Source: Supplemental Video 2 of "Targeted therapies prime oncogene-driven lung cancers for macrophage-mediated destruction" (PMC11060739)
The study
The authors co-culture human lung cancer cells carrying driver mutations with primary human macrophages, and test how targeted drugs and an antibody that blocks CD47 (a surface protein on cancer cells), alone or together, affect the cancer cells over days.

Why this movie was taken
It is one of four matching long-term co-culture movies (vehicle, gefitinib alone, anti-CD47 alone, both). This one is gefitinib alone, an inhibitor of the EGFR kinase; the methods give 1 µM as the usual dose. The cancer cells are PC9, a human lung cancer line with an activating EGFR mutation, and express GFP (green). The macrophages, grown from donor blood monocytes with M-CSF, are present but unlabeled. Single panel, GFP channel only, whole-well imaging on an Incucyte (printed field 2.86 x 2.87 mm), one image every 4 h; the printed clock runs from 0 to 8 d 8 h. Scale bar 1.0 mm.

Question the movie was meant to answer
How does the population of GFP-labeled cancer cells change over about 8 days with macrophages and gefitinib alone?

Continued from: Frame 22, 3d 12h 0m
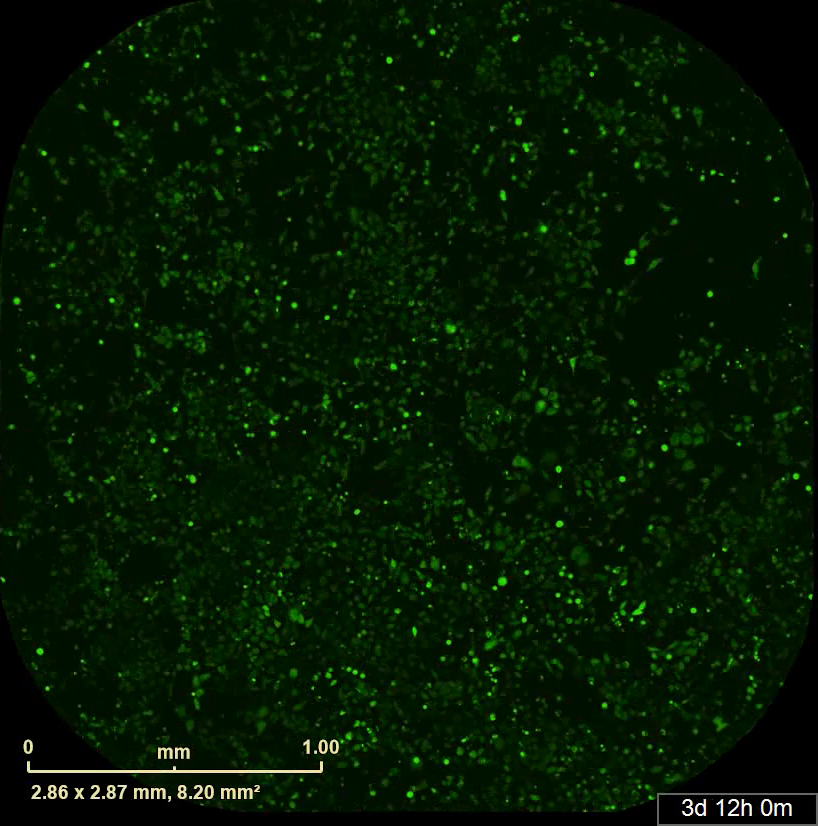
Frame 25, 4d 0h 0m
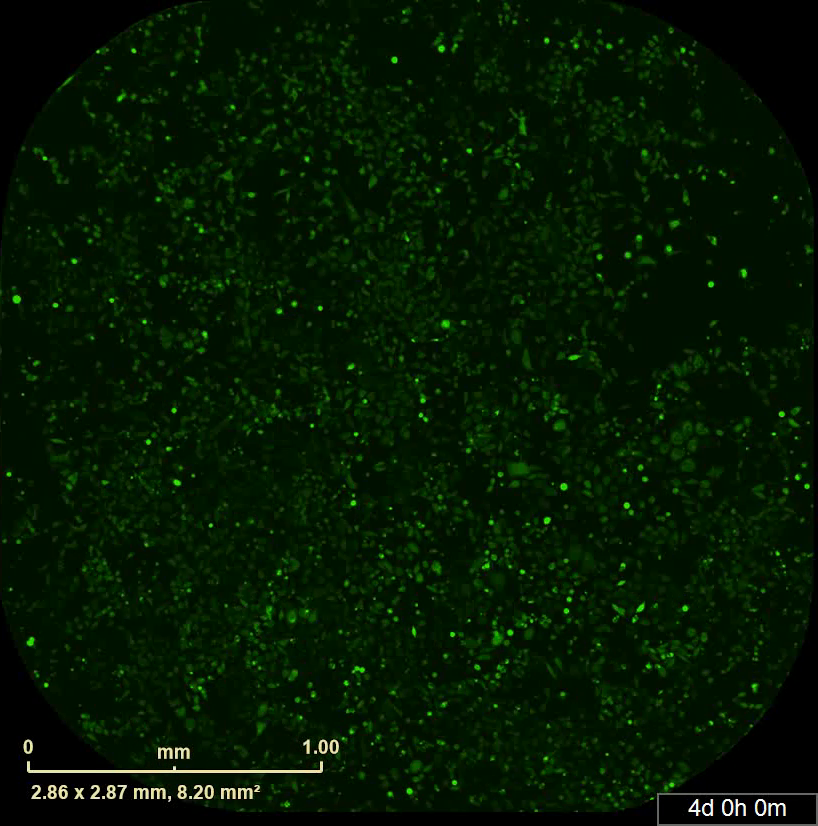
The PC9 population is at a plateau at 96 h, but the plateau hides turnover. The total is level with 84 h, while the number of bright cells has dropped by about a quarter and the lower half has begun to thin by around 5%. The centre and the sparse upper right are still gaining cells. Gefitinib-tolerant cells therefore persist, and continued infilling of open floor roughly balances losses where cells are crowded. Division and migration could both supply the infilling.

Three spheres right of the lower middle drifted slightly but stayed round throughout. This argues against ordinary mitosis and suggests loosely attached, arrested or dying cells that macrophages have not removed. Another bright sphere nearby was gone within 4 h, by re-spreading, detachment or death. A beaded cluster later appeared in that area, possibly apoptotic fragments, though grouped small cells would look similar.

Other cells remain anchored and able to remodel. A bright spindle in the lower middle kept its place and shape, while the broad, flat cell right of centre became more rectangular. In the sparse area, the bright pair gave way to a larger scatter of spread and rounded cells, consistent with separation, migration and perhaps division.

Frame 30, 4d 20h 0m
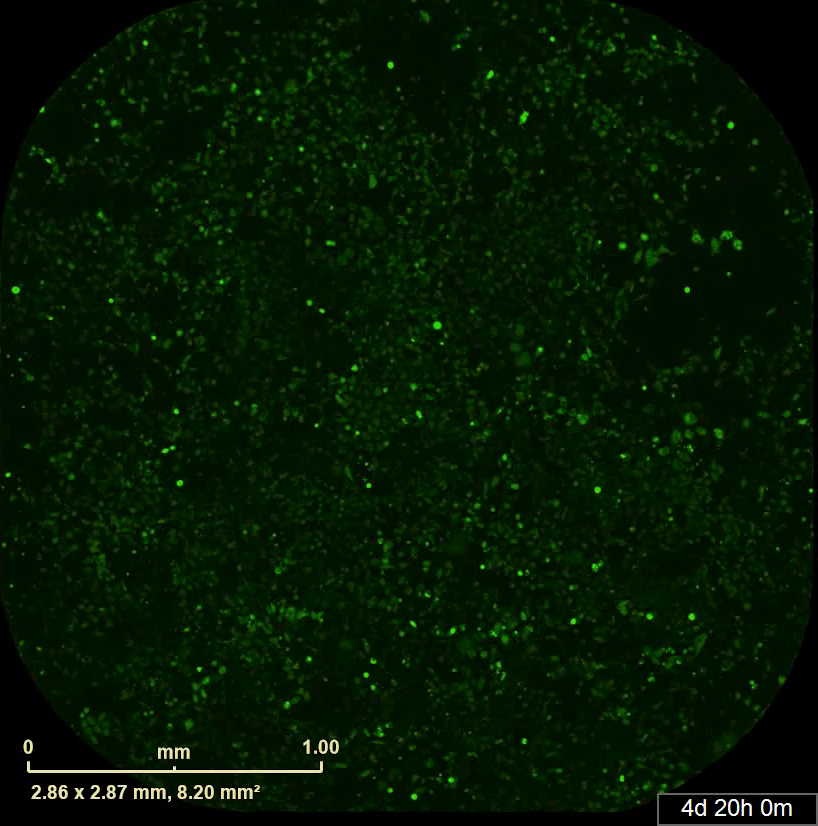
The PC9 population is now shrinking at 116 h. Since 96 h it has lost about a sixth of its resolved cells, some 40% of its brightest cells and about an eighth of its total GFP signal. The loss is uneven: the lower middle and lower right wall lost a quarter or more, whereas the upper left changed little and the sparse upper right still gained. A steady decline that differs from place to place points to real cell loss rather than a focus change, although cells are also slightly dimmer on average. Late drug-induced death, crowding and macrophage uptake could each contribute; this channel cannot separate them.

Individual fates now lean towards loss. The broad, flat cell right of centre sent out processes by 104 h, collapsed into a bright, beaded cluster by 108 h and was gone by 112 h. This sequence suggests apoptosis with fragmentation, followed by detachment or macrophage uptake. Of the bright lower-right pair, one cell dimmed but stayed spread, while the other became irregular and then a bright sphere, which is not by itself death. Of the three nearby spheres, probably only one persists.

In the sparse area, cells spread and then rounded again, so survivors there remain dynamic.

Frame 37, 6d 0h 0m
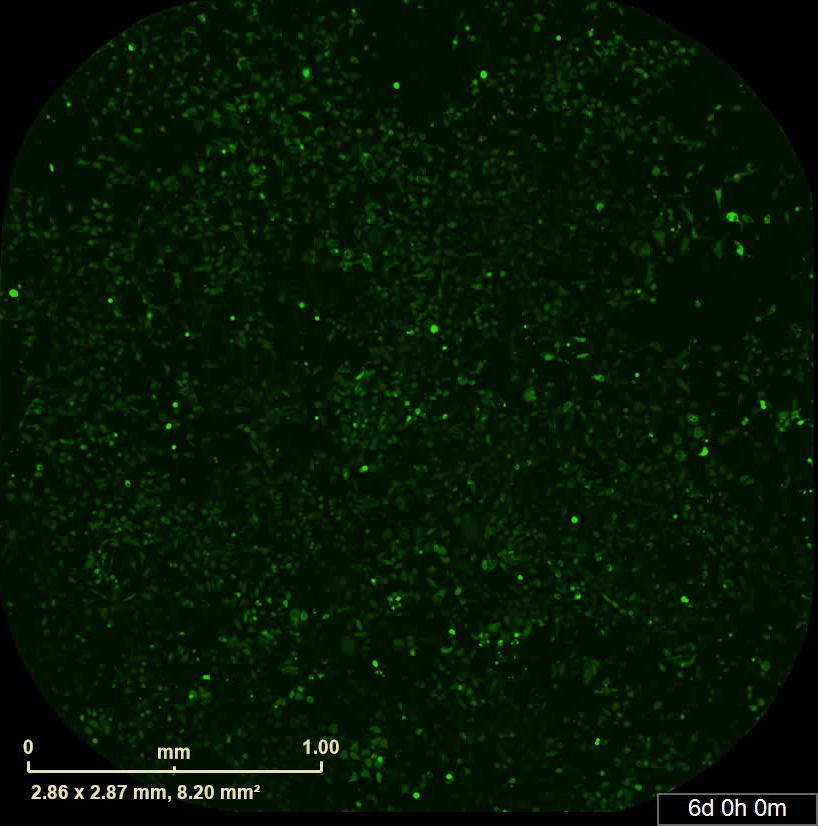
The PC9 population is nearly level at 144 h, only a few per cent below 116 h, so the earlier decline has slowed rather than become a collapse. The crowded lower right wall and lower middle kept thinning, while the sparse upper right reached its fullest so far. The survivors are no larger on average than before, so there is no sign yet of a population of enlarged, arrested cells.

In the sparse upper right, bright rounded cells spread and extended long processes over the 28 h, so these survivors keep adhesion and actin remodelling despite EGFR inhibition. Nearby, a sphere lying alone on bare floor gives a clear picture of a probable death: it was two-lobed at 124 h, smaller and compact by 128 h, split into dim fragments at 140 h and was fading at 144 h. No labelled cell touched it, though an unlabelled macrophage may have. Death probably continues elsewhere too: in the lower middle, a group of spread and rounded cells became a string of bright beads within the last 4 h, suggesting apoptotic fragmentation.

Three older spheres remained round throughout. The ones near the centre and left wall barely moved, while the third drifted about 0.1 mm, possibly a loose dying cell or one carried by a macrophage. Their persistence argues against efficient clearance.

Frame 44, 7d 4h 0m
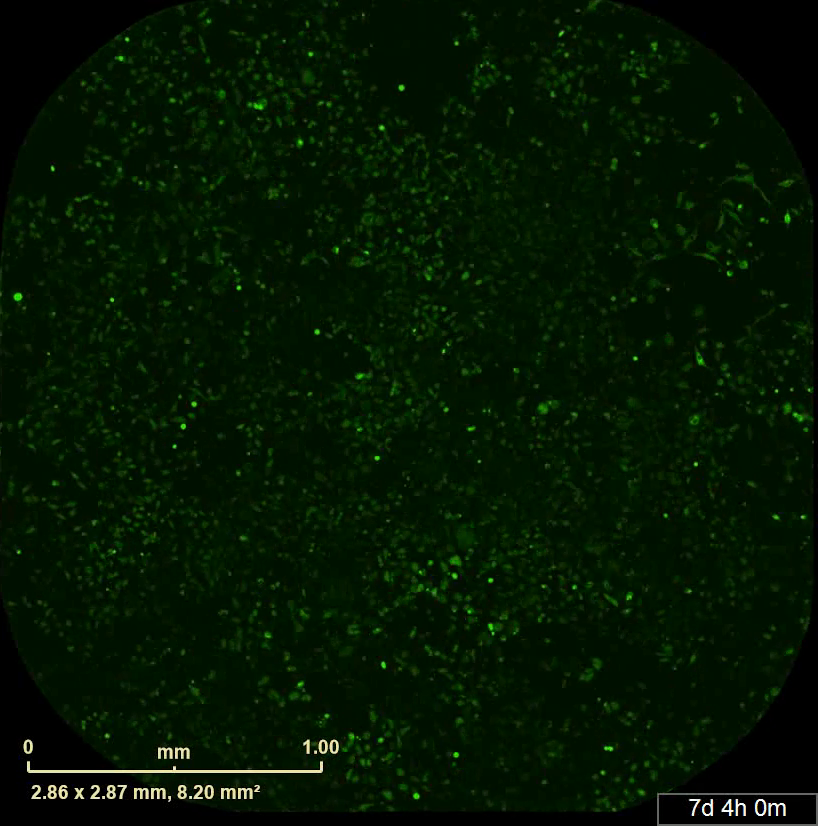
The PC9 population is thinning again at 172 h, by about a sixth over 28 h. The lower right wall lost a third of its remaining cells, and the centre and left side also thinned, while the lower middle and sparse upper right held roughly steady. The remaining cells are as bright on average as before, so this is loss of cells more than fading of GFP. Attrition now exceeds any residual division, yet a large gefitinib-tolerant population remains.

In the sparse upper right, bright compact cells gave way over the last 8 to 12 h to thin spindles with long processes. These survivors are probably spreading and migrating; an EMT-like shift, reported in gefitinib-resistant PC9 lines [PMC5500319], is possible, but shape alone cannot show it. The dim fragments of the lone sphere on the bare floor had almost vanished by 160 h, so its remains took about a day to disappear.

The long-lived sphere near the centre and another in the lower right disappeared between 152 and 160 h, by lysis, detachment or delayed engulfment, while the left-wall sphere persisted. Removal of such cells is therefore slow rather than absent. The lower-middle beads also scattered and faded early, supporting apoptotic fragmentation. A very large, faint body above them became clearer and stayed put, perhaps an enlarged PC9 cell or a GFP-carrying macrophage.

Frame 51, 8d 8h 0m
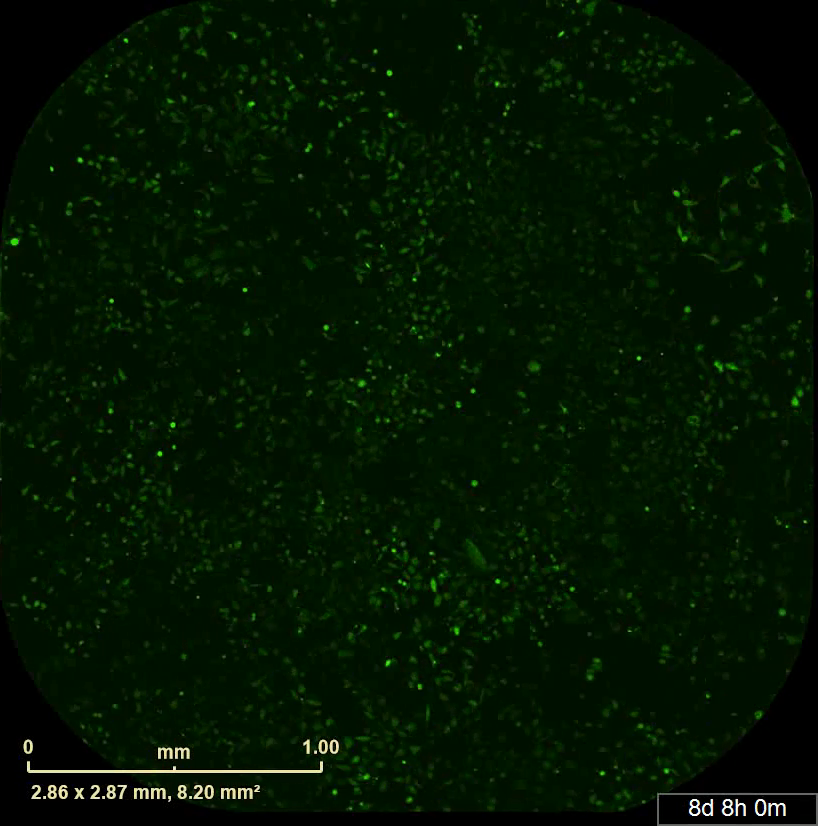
The PC9 population has thinned further but is not eliminated at 200 h. It lost nearly a quarter of its cells in the last 28 h and is down to about half of its peak near 88 h, though still above the number first seeded. The losses have widened the gaps, now including the upper left and the centre, and those that remain are no dimmer than before. Gefitinib with macrophages therefore restrains and slowly erodes the cancer cells rather than eradicating them, leaving drug-tolerant survivors that could seed later regrowth. At the same time the vehicle well is a dense sheet with roughly five times the GFP signal, so the restraint depends on gefitinib; macrophages with CD47 intact do not provide it alone.

The survivors remain active. In the sparse upper right, cells still extend long, curved processes. The very large, faint body in the lower middle, about 75 µm across, stayed round until 192 h, then elongated within 8 h into a spindle about 0.14 mm long. It is therefore probably a living, polarising cell, either an unusually large PC9 cell or a GFP-carrying macrophage.

The left-wall sphere, which had wandered little, moved almost 0.2 mm along the wall in bursts while staying round. It is probably loosely attached or carried by a macrophage, still without visible clearance.

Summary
PC9 cells depend on mutant EGFR signalling through ERK and AKT. In other work, gefitinib blocks that signal, causing G1 arrest and BIM-driven apoptosis [PMC2043012] but sparing drug-tolerant cells, while CD47 restrains phagocytosis. In this well, PC9 cells began as sparse round cells and clumps, then attached, flattened and dispersed over the first 20 h. They went on increasing: separate labelled cells reached a little over twice the starting number by 44 h and peaked near 2.8 times at about 88 h. Dispersal inflates the early part, but in the sparse upper right two cells rounded and four spread cells followed between 52 and 64 h, as two divisions would leave. Growth stopped first where cells were crowded. From about 96 h the population declined, most strongly along the lower right wall, while the sparse area filled until about 144 h. One flat cell beaded and vanished between 104 and 112 h, and a lone sphere fragmented and faded between 124 and 160 h, both suggesting apoptosis. At 200 h about half of the peak number remained. Macrophage contact and engulfment were never visible, so the cause of the loss remains open.

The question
With macrophages and gefitinib alone, the labelled population grows slowly until about 3 days, holds a plateau to about 4 days, then erodes without being cleared. The 0, 44, 88 and 200 h frames show this arc best. Persistence is clear: more separate cells remain at 200 h than were first seeded. The late decline is probably real, since image sharpness held steady and the remaining cells were no dimmer between 116 and 200 h; between 64 and 116 h fading also contributed. Absolute numbers are approximate because clumps and crowding hide cells. In the matching wells, vehicle cells grew to a dense sheet with about five times the signal, anti-CD47 alone cleared areas but left dense foci, and the combination removed nearly all labelled cells. Gefitinib therefore supplies the restraint here, and CD47 blockade is needed for elimination. A macrophage-free gefitinib well is still needed to show whether macrophages add to the late loss.

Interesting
First, gain and loss depend on place. The crowded lower right lost about three quarters of its cells after 64 h while the sparse upper right kept filling for days. The pattern is clear, its cause is not: density, nutrients, or uneven macrophages could explain it. Varying seeding density with labelled macrophages would test this.

Second, survivors in the sparse area become thin and extend long, curved processes by 172 to 200 h. EMT is reported in gefitinib-resistant PC9 lines [PMC5500319], but long spindles also occur in the vehicle well, so a low-density migratory state is at least as likely. Staining for vimentin and E-cadherin would help.

Third, a very large, faint body about 75 µm across elongated between 192 and 200 h into a spindle about 0.14 mm long. Similar giant bodies are present in the vehicle well from the start, so drug-induced enlargement is not needed to explain it. A macrophage label such as CD14 or CD68, with DNA content, would identify it.

Fourth, some bright spheres persisted for days, and one moved almost 0.2 mm along the left wall. Clearance of rounded cells may be inefficient, though these could be viable. Annexin V or caspase reporters, labelled macrophages and faster imaging would test this.

